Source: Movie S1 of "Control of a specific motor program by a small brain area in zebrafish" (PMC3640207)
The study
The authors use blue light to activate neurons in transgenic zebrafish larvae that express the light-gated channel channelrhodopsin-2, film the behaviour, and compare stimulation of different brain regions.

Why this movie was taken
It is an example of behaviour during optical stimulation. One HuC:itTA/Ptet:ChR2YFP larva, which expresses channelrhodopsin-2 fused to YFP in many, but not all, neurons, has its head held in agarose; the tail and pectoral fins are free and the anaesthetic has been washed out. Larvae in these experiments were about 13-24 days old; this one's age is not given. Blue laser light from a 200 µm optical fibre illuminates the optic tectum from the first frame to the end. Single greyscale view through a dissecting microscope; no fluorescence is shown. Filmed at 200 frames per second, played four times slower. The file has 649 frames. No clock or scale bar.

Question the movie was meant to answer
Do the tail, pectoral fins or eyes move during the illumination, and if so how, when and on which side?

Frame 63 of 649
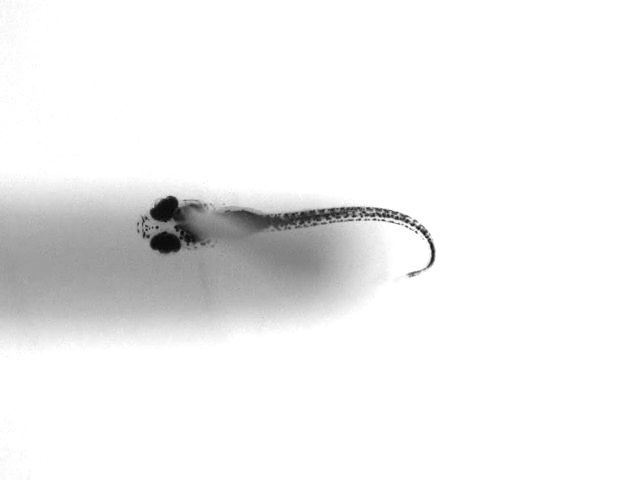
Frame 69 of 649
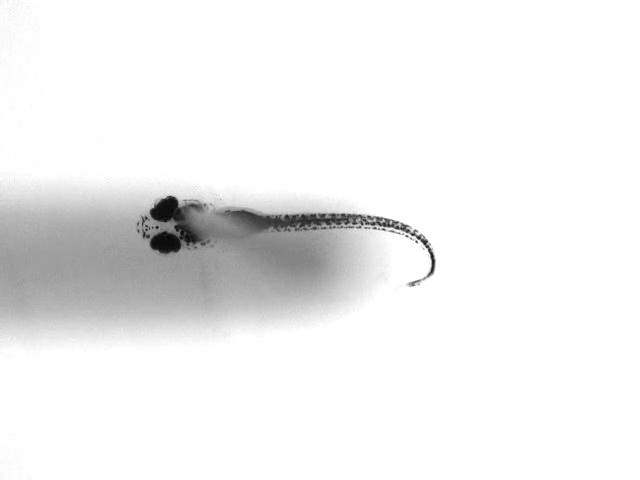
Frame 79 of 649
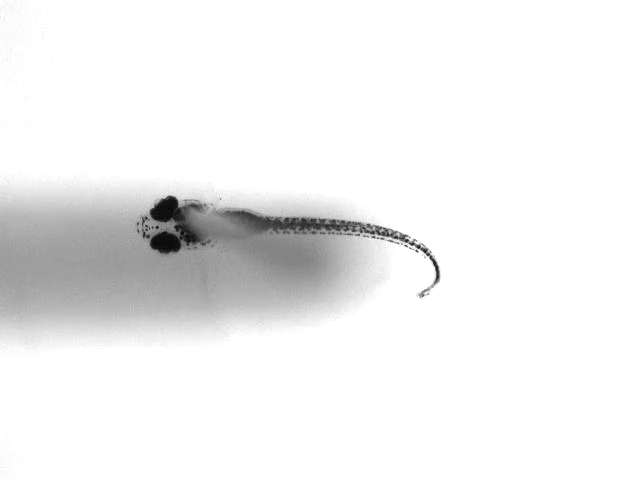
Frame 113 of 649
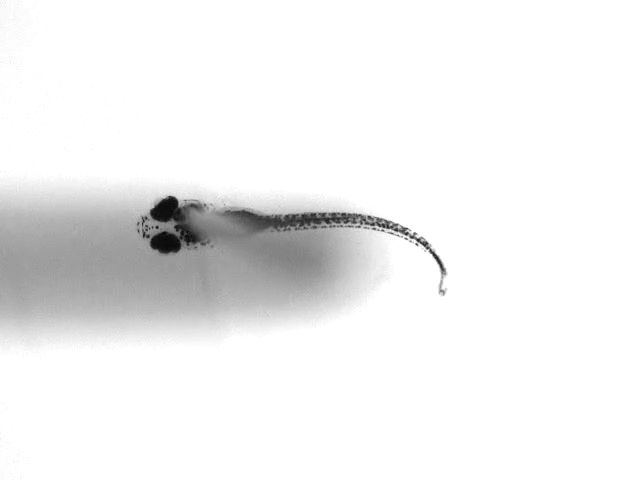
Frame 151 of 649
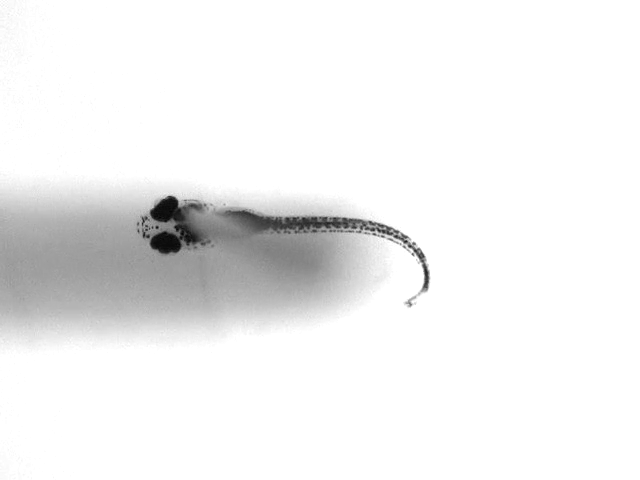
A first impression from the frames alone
Eye convergence outlasts the locomotor bout under unchanged light. Per the close-viewing notes, the right eye turns nasally by roughly 10° and the left by about 5°. Both hold these angles to the last frame, although tail beats and fin strokes end near frame 329 and the light stays on. A simple fade of ChR2 current should weaken every output, so either a gaze-holding circuit or continuing tectal/oculomotor drive is separate from the drive that starts and sustains swimming. Hunting larvae are known to keep their eyes converged between swims. Persistence after an optically driven bout with no prey present suggests, as inference, a hunting-like state that can be latched. The angles are small and approximate at this resolution.

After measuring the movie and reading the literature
Eyes stay turned inward after swimming movements stop
In one baby zebrafish whose midbrain is lit with blue light, both eyes swing inward during a prey-hunting tail movement and stay inward for at least 0.8 s after the tail and fins stop beating, as is usual in hunting fish; because the light never goes off, a lasting "latched" state is not shown.

The sighting holds for one bout in one larva, in both eyes. The larger claim is untested: the light never goes off, and there is no second trial or non-expressing sibling to open.

Blue light is on from the first frame. About 0.13 s later the tail bends left and both eyes rotate towards the nose. The right eye makes one fast step of about 30 ms; the left creeps in throughout the bout to 7-8 degrees. Tail and fin beats end at frames 317-329. For the remaining 0.80 s the eyes stay in. Between the late bout and the last 100 frames, the rotation fit goes from 3.85 to 3.76 degrees for the right eye and 5.85 to 6.78 for the left, and the same fit detects an injected return of 1 degree in either eye. Against a perfect hold, the right-eye outline returns by 7%, worth roughly 1-1.5 degrees, a lens patch by about a third, and the left ellipse drifts back by 0.6 degrees per second. The right eye's absolute angle depends on method (3.5 to about 12 degrees). Head pigment turns by about a degree or less.

One detail changes the contrast. The tail is not at rest when beating stops: it stays bent and relaxes with a time constant near 0.25 s. Posture in general outlasts the rhythm; only the eyes fail to relax.

The source paper reports that stimulation evokes J-turns with convergence, absent in wild-type siblings, and that J-turns usually stop before the light, perhaps through fatigue, ChR2 inactivation or adaptation. Fig 2A plots a fast right and slow left convergence that stays flat, apparently in this same fish, but ends too early to show the quiet period. I opened all eight figures; none shows it. The eye on the stimulated side moves more and faster, which may explain the asymmetry.

Sustained convergence is the ordinary hunting pattern. The nearest paper I opened, PMC6783268, evokes prey-free swim sequences under sustained vergence. Larval gaze holding decays over seconds even in darkness, so 0.8 s needs no special memory, though the small drift suggests drive continues. Separate control of eyes and swimming is reasonable but inferred; "latched" is not supported, and a fading current need not weaken all outputs equally. The deciding test is light offset in the quiet period.

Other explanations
1. Tracking, head-motion or compression artefact: under 0.02. FOR: head pigment fits are not exactly zero. AGAINST: opposite rotations, injected-rotation test, visible outlines.
2. Plain leaky gaze holding after a convergent saccade, no continuing drive or hunting state: about 0.25, overlapping with the best account. FOR: drift time constants in 5-6 day larvae in the dark are 1.8 s (N->T) and 3.8 s (T->N), so 0.8 s needs little. AGAINST: tau 1.8 s would lose about 36% (over 3 deg of vergence); seen is about 0.1-1.5 deg. Age and lighting differ.
3. Visual response of the eyes to blue light: under 0.05; 0 of 32 wt trials/fish in Fig 2C converged (the text gives n = 32).
4. Hunting-like state latched independently of drive: about 0.08. Needs light offset; not testable.
5. Fading ChR2 current with different thresholds: about 0.2 as a contributor. FOR: tail bend relaxes slowly; authors list fatigue, ChR2 inactivation or adaptation. The reader's rule that a fade must weaken every output does not hold if a rhythm has a threshold while a tonic output saturates (inference).

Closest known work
Nearest: PMC6783268 (opened, passages). Same: prey-free optogenetic stimulation of single pretectal neurons gives swim-bout sequences with sustained elevated vergence, durations and angles like natural hunting; avOT stimulation in the same ChR2 line also gives hunting-like behaviour. Differs: single-cell result is in free-swimming 6-7 dpf larvae; I found no statement on eyes after the last bout in tethered fish. LEFT AS NEW: only the head-fixed description that, in one trial under constant light, vergence holds while beats stop and tail bend relaxes.
PMC7618497 (opened, passages): high vergence sustained throughout prey tracking; convergent saccades in tethered larvae give large sustained vergence. Differs: visual or prey-driven.
PMC5050213 (opened, passages): seconds-long post-saccadic drift in the dark. Differs: spontaneous conjugate saccades.
PMC3640207: the source, opened. PMC3240898 (Bianco 2011) not available. PMC3937552 seen in search only, not opened.

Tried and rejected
Right-eye ellipse at thresholds 35 and 65 jumps when adjoining dark tissue merges; not used. A right lateral-edge slope changes sign against the other measures (-5 to -15 deg) with jumps of about 10-20 deg, because the lens bump passes through the fitted columns; not used as an angle. Medial-edge contour slopes were discontinuous and failed. Template projections on head-pigment boxes also rise (0.8-1.1), with rms only 2.6-3.4 grey levels against 9-22 for eyes; they show slight head or image change at bout onset, bounded by the pigment fits. First tail script gave NaN from a wrong window; redone. Matching Fig 2A to this trial: right step agrees in timing, left eye is faster in the figure; same larva likely, same trial not established. The first synthetic test turned the neighbours with the eye, so a check repeated it rotating only the eye in real frames.

